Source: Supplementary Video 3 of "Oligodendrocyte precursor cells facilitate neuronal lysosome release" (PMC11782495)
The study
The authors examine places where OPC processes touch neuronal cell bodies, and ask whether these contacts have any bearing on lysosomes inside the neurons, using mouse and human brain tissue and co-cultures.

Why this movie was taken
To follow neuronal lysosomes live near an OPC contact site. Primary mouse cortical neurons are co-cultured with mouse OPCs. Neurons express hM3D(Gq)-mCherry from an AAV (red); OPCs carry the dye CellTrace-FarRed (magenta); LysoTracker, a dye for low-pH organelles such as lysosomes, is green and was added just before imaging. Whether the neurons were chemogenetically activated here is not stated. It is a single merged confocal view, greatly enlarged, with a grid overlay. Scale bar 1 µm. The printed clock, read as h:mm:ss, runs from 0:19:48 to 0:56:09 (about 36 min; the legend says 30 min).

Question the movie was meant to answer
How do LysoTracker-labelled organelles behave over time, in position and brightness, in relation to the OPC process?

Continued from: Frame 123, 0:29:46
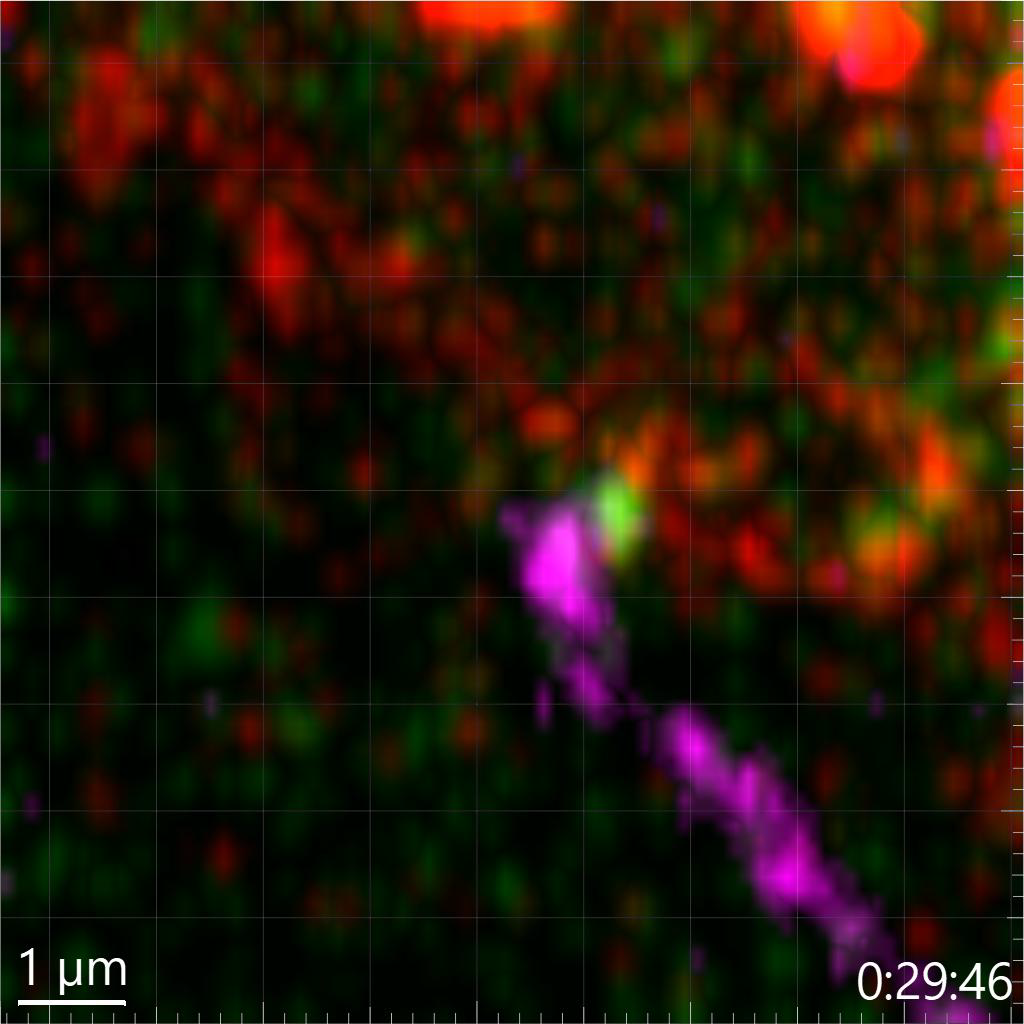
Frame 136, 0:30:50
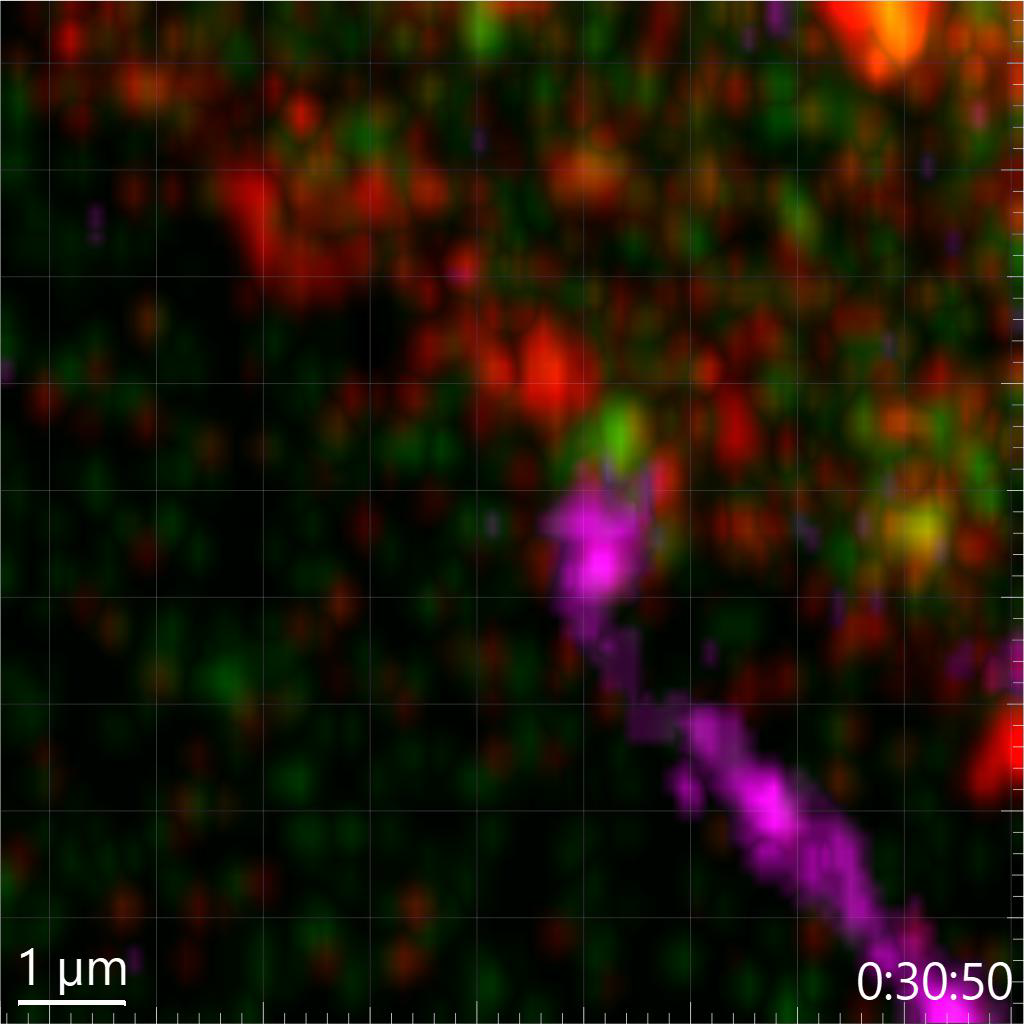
The neuron's small acidic organelle stays with the OPC process but moves around its tip and loses some LysoTracker signal. It overlaps CellTrace strongly at 0:29:56 and is a bright, more distinct body on the swelling's flank by 0:30:06, so apposition again fits better than transfer. Between 0:30:16 and 0:30:30 it shifts about 0.8 µm to the swelling's neuron-facing end. The swelling moves far less, so whole-field drift cannot explain the shift. Sliding along an apposed surface or a short motor pull could, suggesting a tether loose enough to allow movement about five minutes after first contact.

The organelle dims at 0:30:16, partly recovers by 0:30:40, and ends paler. The mixed LysoTracker–mCherry body about 3 µm away is still labelled at 0:30:30, so bleaching alone is unlikely, but LysoTracker deeper in the neuron has also become weaker, so dye loss or a slow focus change may contribute. Tilting, a mild pH rise or partial release also remain possible; no fusion is resolved. mCherry structures now flank the organelle, consistent with the neuronal edge.

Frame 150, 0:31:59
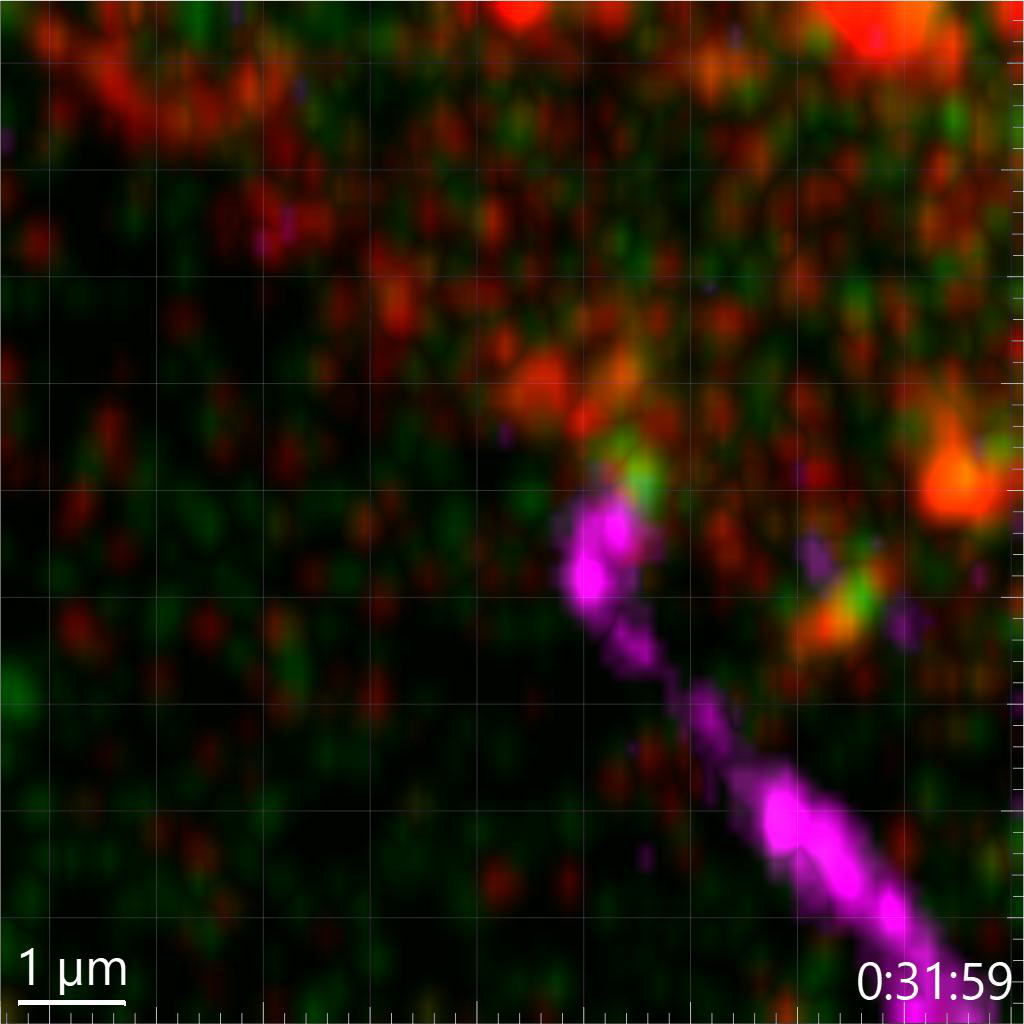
The neuron's small acidic organelle stays docked at the OPC tip, now just over six minutes after first contact, and its last loss of LysoTracker signal proves reversible. It is broad and pale at 0:31:14, overlapping mCherry, small at 0:31:34, compact and bright at 0:31:49, then pale again by 0:31:59. The recovery argues against complete discharge; tilting, small focus changes or a fluctuating pH fit better, and no fusion is resolved. It ends about 0.4 µm closer along the swelling's neuron-facing flank, consistent with a loose tether.

The mixed LysoTracker–mCherry body also shifts toward the OPC, by about 1 µm by 0:31:14, then stalls with its edge roughly 1.5 µm from the swelling. The swelling barely moves, so whole-field drift cannot explain this; a short motor-driven run could, if it is the same body. Its LysoTracker and mCherry parts keep rearranging, as expected for abutting compartments or a rotating endolysosome. Faint CellTrace flecks beside it could be a thin OPC branch or noise.

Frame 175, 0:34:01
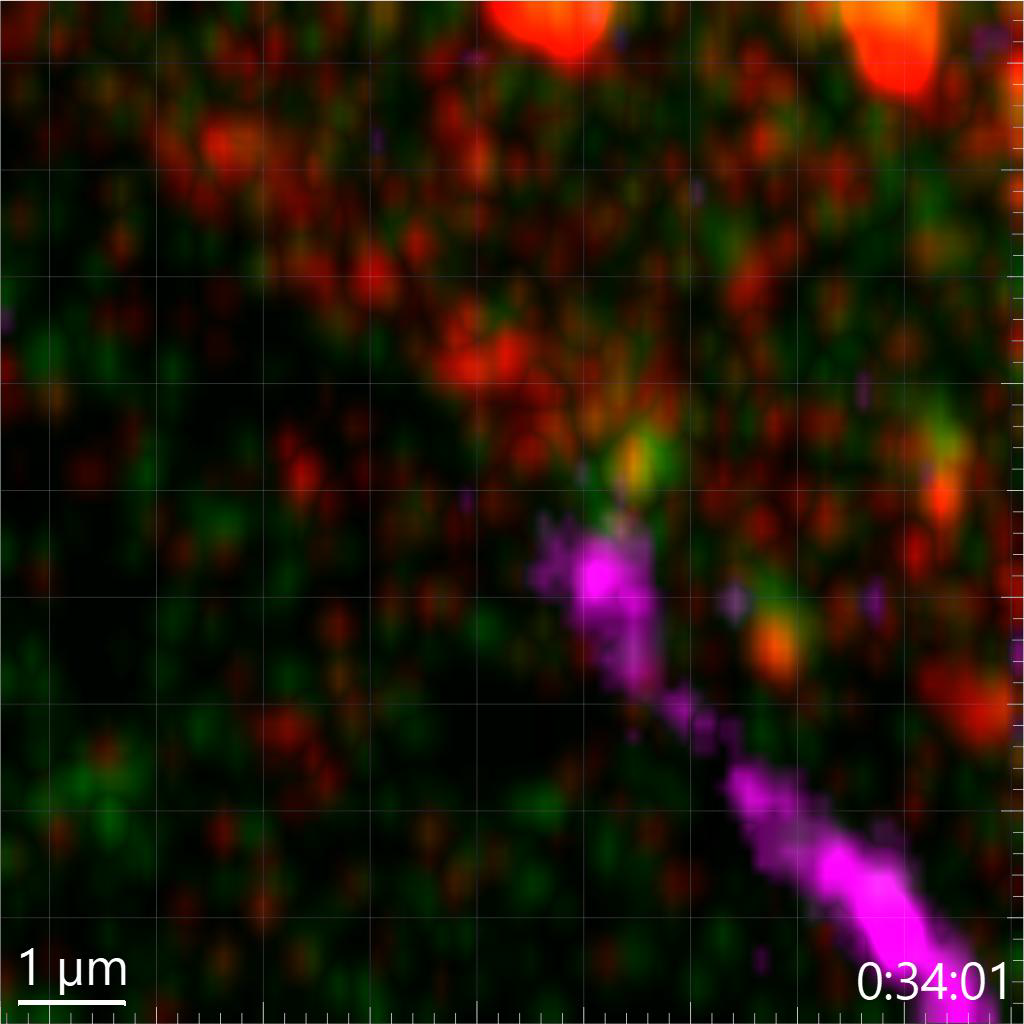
The neuron's small acidic organelle loosens from the OPC tip without leaving its neighbourhood, just over eight minutes after first contact. It is broad and overlaps CellTrace at 0:32:38, but by 0:33:02 it sits about 0.9 µm deeper, compact and bright, with a gap of roughly 0.5 µm from the swelling. The gap then varies between about 0.2 and 0.6 µm. This fits a loose, reversible tether or brief motor pulls better than firm docking.

Its regained LysoTracker signal shows that it had not emptied. The swelling is paler when the organelle is brightest, as expected if they lie at slightly different depths and focus moves between them. By 0:34:01 the organelle is dim again and mixed with mCherry, so a pH change or partial release remains possible; no fusion is resolved.

The mixed LysoTracker–mCherry body moves about 0.6 µm closer by 0:32:18, then hovers roughly 1 µm from the swelling, ending mCherry-dominated. Its approach stalls again, and its changing composition still fits abutting compartments or a rotating endolysosome.

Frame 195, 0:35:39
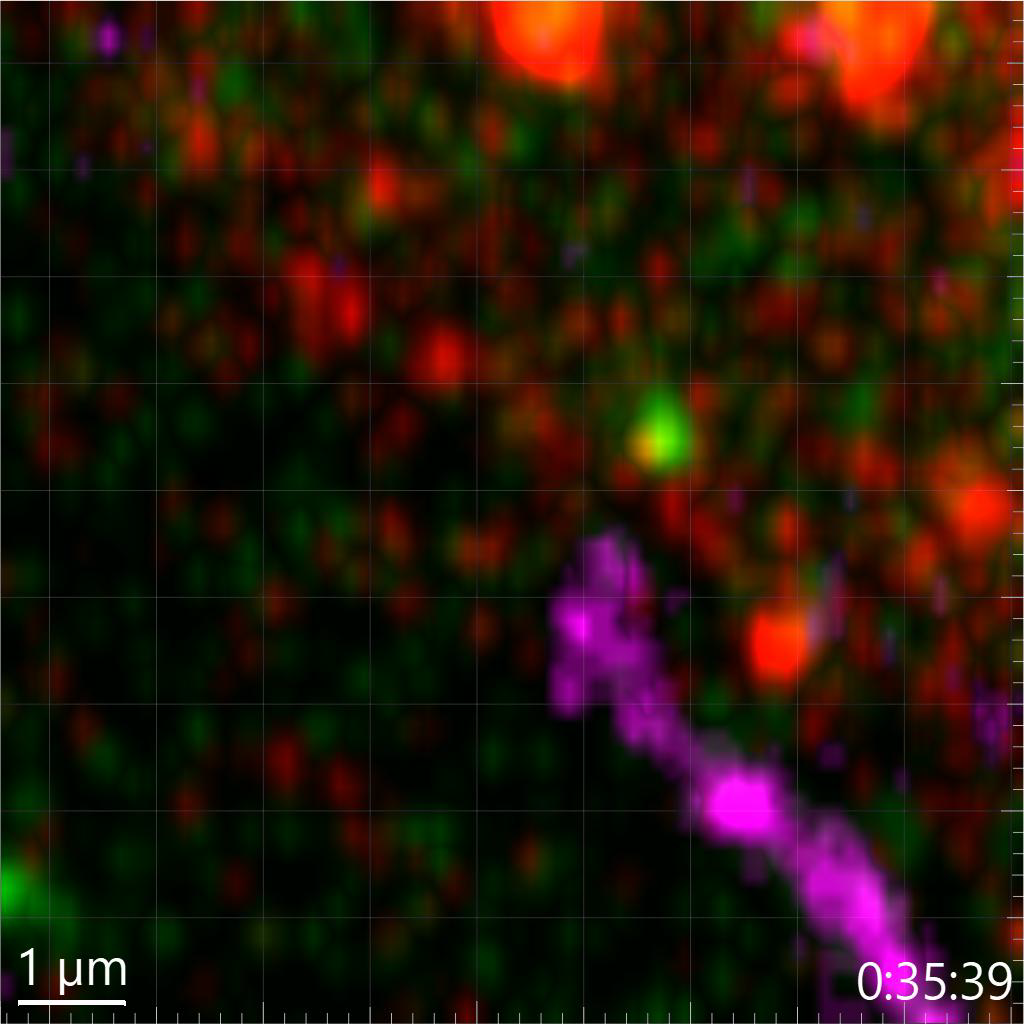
The neuron's small acidic organelle stays near the OPC tip, nearly ten minutes after first contact, but no longer touches it. The gap from the swelling is about 0.2–0.3 µm until 0:34:40, then widens to about 0.7 µm, mostly because the visible OPC tip recedes by roughly 0.3 µm as it becomes narrower and paler. LysoTracker is bright at 0:34:50, faint at 0:35:05, mixed with mCherry at 0:35:24 and bright again at 0:35:39. The organelle therefore remains acidic, and loose confinement fits better than docking or complete release.

The OPC tip loses CellTrace signal while its neck fills in and a bright bead appears in the shaft. Cytoplasm may be shifting back along the process, or the process may be tilting through focus.

The second, mixed body holds its place, about 1 µm from the process. LysoTracker and mCherry overlap by 0:35:05, lie side by side at 0:35:24, and end as bright mCherry with little LysoTracker. Simple defocus of one uniform compartment would dim both. Abutting compartments fit best, though a pH rise remains possible because mCherry is relatively pH-resistant.

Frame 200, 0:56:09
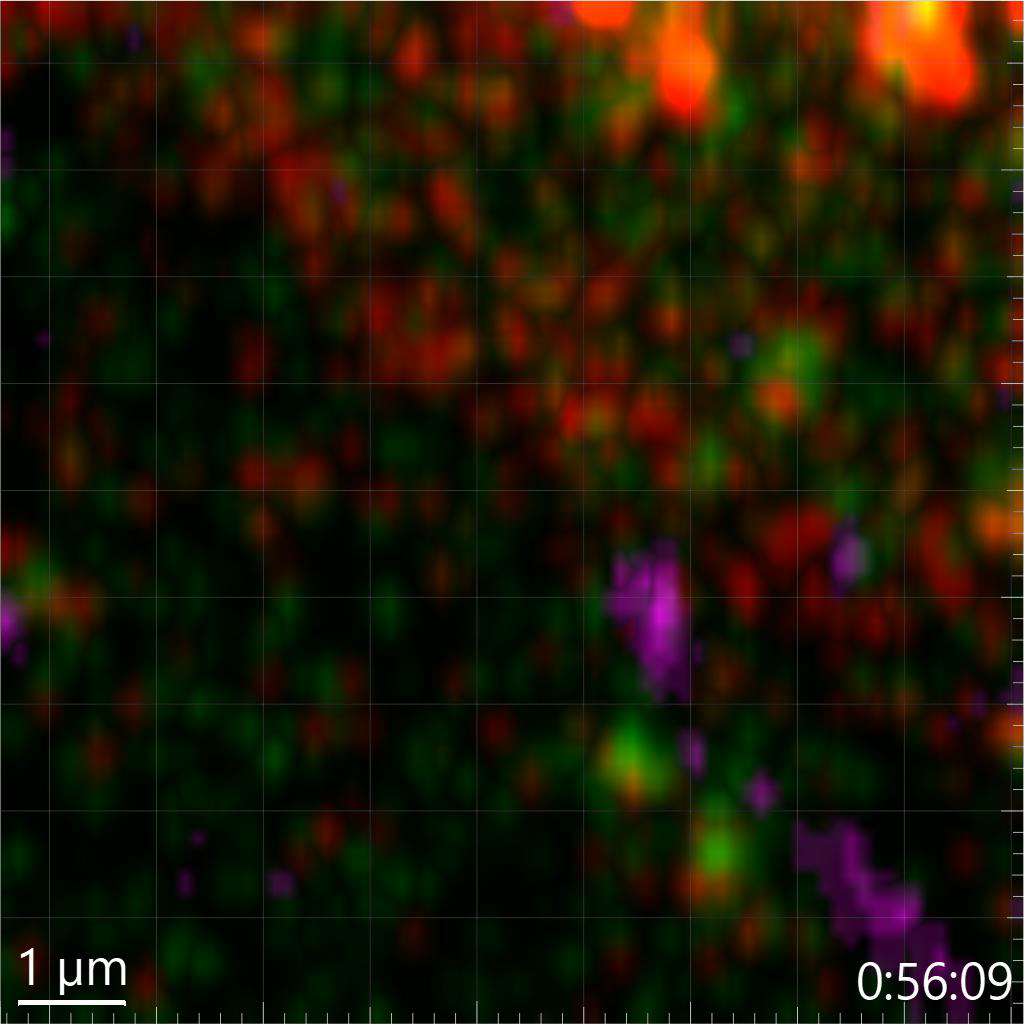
The neuron's small acidic organelle is still labelled and about 0.7 µm from the OPC tip at 0:35:59, over ten minutes after first contact, so it has not fully discharged up to then. It looks two-lobed at 0:35:49, then compact and bright again. The second body regains LysoTracker by 0:35:49 while its bright mCherry signal fades, which argues against a lasting pH rise and fits rearranging compartments. Another acidic organelle is visible in the mCherry-poor region, more than 5 µm from the OPC process, at 0:35:59, so not every acidic organelle here lies in the mCherry-rich part of the neuron.

Twenty minutes then go unseen. By 0:56:09 no bright acidic organelle remains at the tip. A dim LysoTracker–mCherry body lies almost 2 µm deeper in the neuron, and two others sit beside the OPC process in the mCherry-poor region, possibly in a neurite or the OPC itself. None can be matched to the earlier organelles, so release, transport away, defocus and dye loss all remain possible. The swelling persists within about 0.5 µm of its old place, but the process is paler and broken, through thinning, bleaching or focal drift. The movie therefore supports prolonged, loose association at the contact, but does not demonstrate exocytosis.

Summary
Neurons degrade worn-out material in lysosomes, which the V-ATPase keeps acidic. In other work, motors carry lysosomes along microtubules, and neuronal lysosomes can fuse with the plasma membrane (PMC5222721). Here, a CellTrace-filled OPC process ends in a swelling, probably its tip, at the edge of an mCherry-rich neuron. At 0:19:48 two strongly acidic organelles lie 1–2 µm from it. The larger one loses most of its LysoTracker signal away from the tip by 0:22:10 and regains only about half of its starting signal by 0:23:14. The smaller one waits, then runs toward the tip from 0:23:14, pausing about 0.3–0.4 µm away at 0:23:39. It retreats by about 0.5 µm, returns and touches the swelling at 0:25:51, and overlaps its flank at 0:26:01. It then stays at or near the tip for about ten minutes, still at the flank at 0:29:46, loosening by 0:33:02. Its LysoTracker signal falls and recovers repeatedly, so it has not fully discharged by 0:35:59. The larger organelle, or a mixed body that may be it, comes within about 0.8 µm (0:24:47) but does not dock. After twenty unseen minutes, at 0:56:09, the tip has no bright acidic organelle, and the OPC process is pale and broken.

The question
Partly. For position, one acidic organelle, if tracked correctly, approaches the OPC tip (0:23:14–0:23:39), reaches it (0:25:51–0:26:01) and lingers. Deep mCherry compartments barely move during these runs, so drift does not explain them. This shows prolonged, loose association, but without a contact-free comparison it does not show that the OPC attracts lysosomes. For brightness, each sharp dimming beside the tip is reversible, for example at 0:27:19 and from 0:28:57 to 0:29:12, and similar dimming occurs away from it. Focus shifts or small pH changes therefore explain it at least as well as partial release. The docked organelle is on average about a quarter dimmer after 0:28:57 than in the three minutes before, but LysoTracker deeper in the neuron also weakens, so dye loss, bleaching or slow focus drift could account for this. The organelle's absence at 0:56:09 could mean release, transport, defocus or dye loss, because 0:35:59–0:56:09 is unseen. Exocytosis is not demonstrated.

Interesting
First, the organelle runs, slows at the tip, slides along it and loosens, with later gaps under about 0.8 µm. This could be a reversible tether at the neuronal cortex, or motors at a microtubule end. Confidence is moderate for the behaviour, low for the cause. Test by 3D tracking at contact and matched non-contact sites, with Arl8 or kinesin-1 knockdown.

Second, LysoTracker and mCherry often lie side by side and alternate in dominance. Receptor may be reaching endolysosomes for degradation, or acidic organelles may abut receptor-carrying ones. Confidence is moderate for proximity, low for shared compartments; movement between channel exposures could mimic separation. Test with LAMP1 and Rab7 labels and simultaneous imaging.

Third, at 0:56:09 two dim LysoTracker–mCherry bodies lie beside the OPC process, outside the mCherry-rich region. They could be neurite lysosomes, OPC lysosomes or neuronal material taken up by the OPC. Another acidic organelle already lies in that region, far from the process, at 0:35:59, so uptake is not needed to explain them. Confidence is very low. Test with neuron-only LAMP1-HaloTag and correlative electron microscopy.

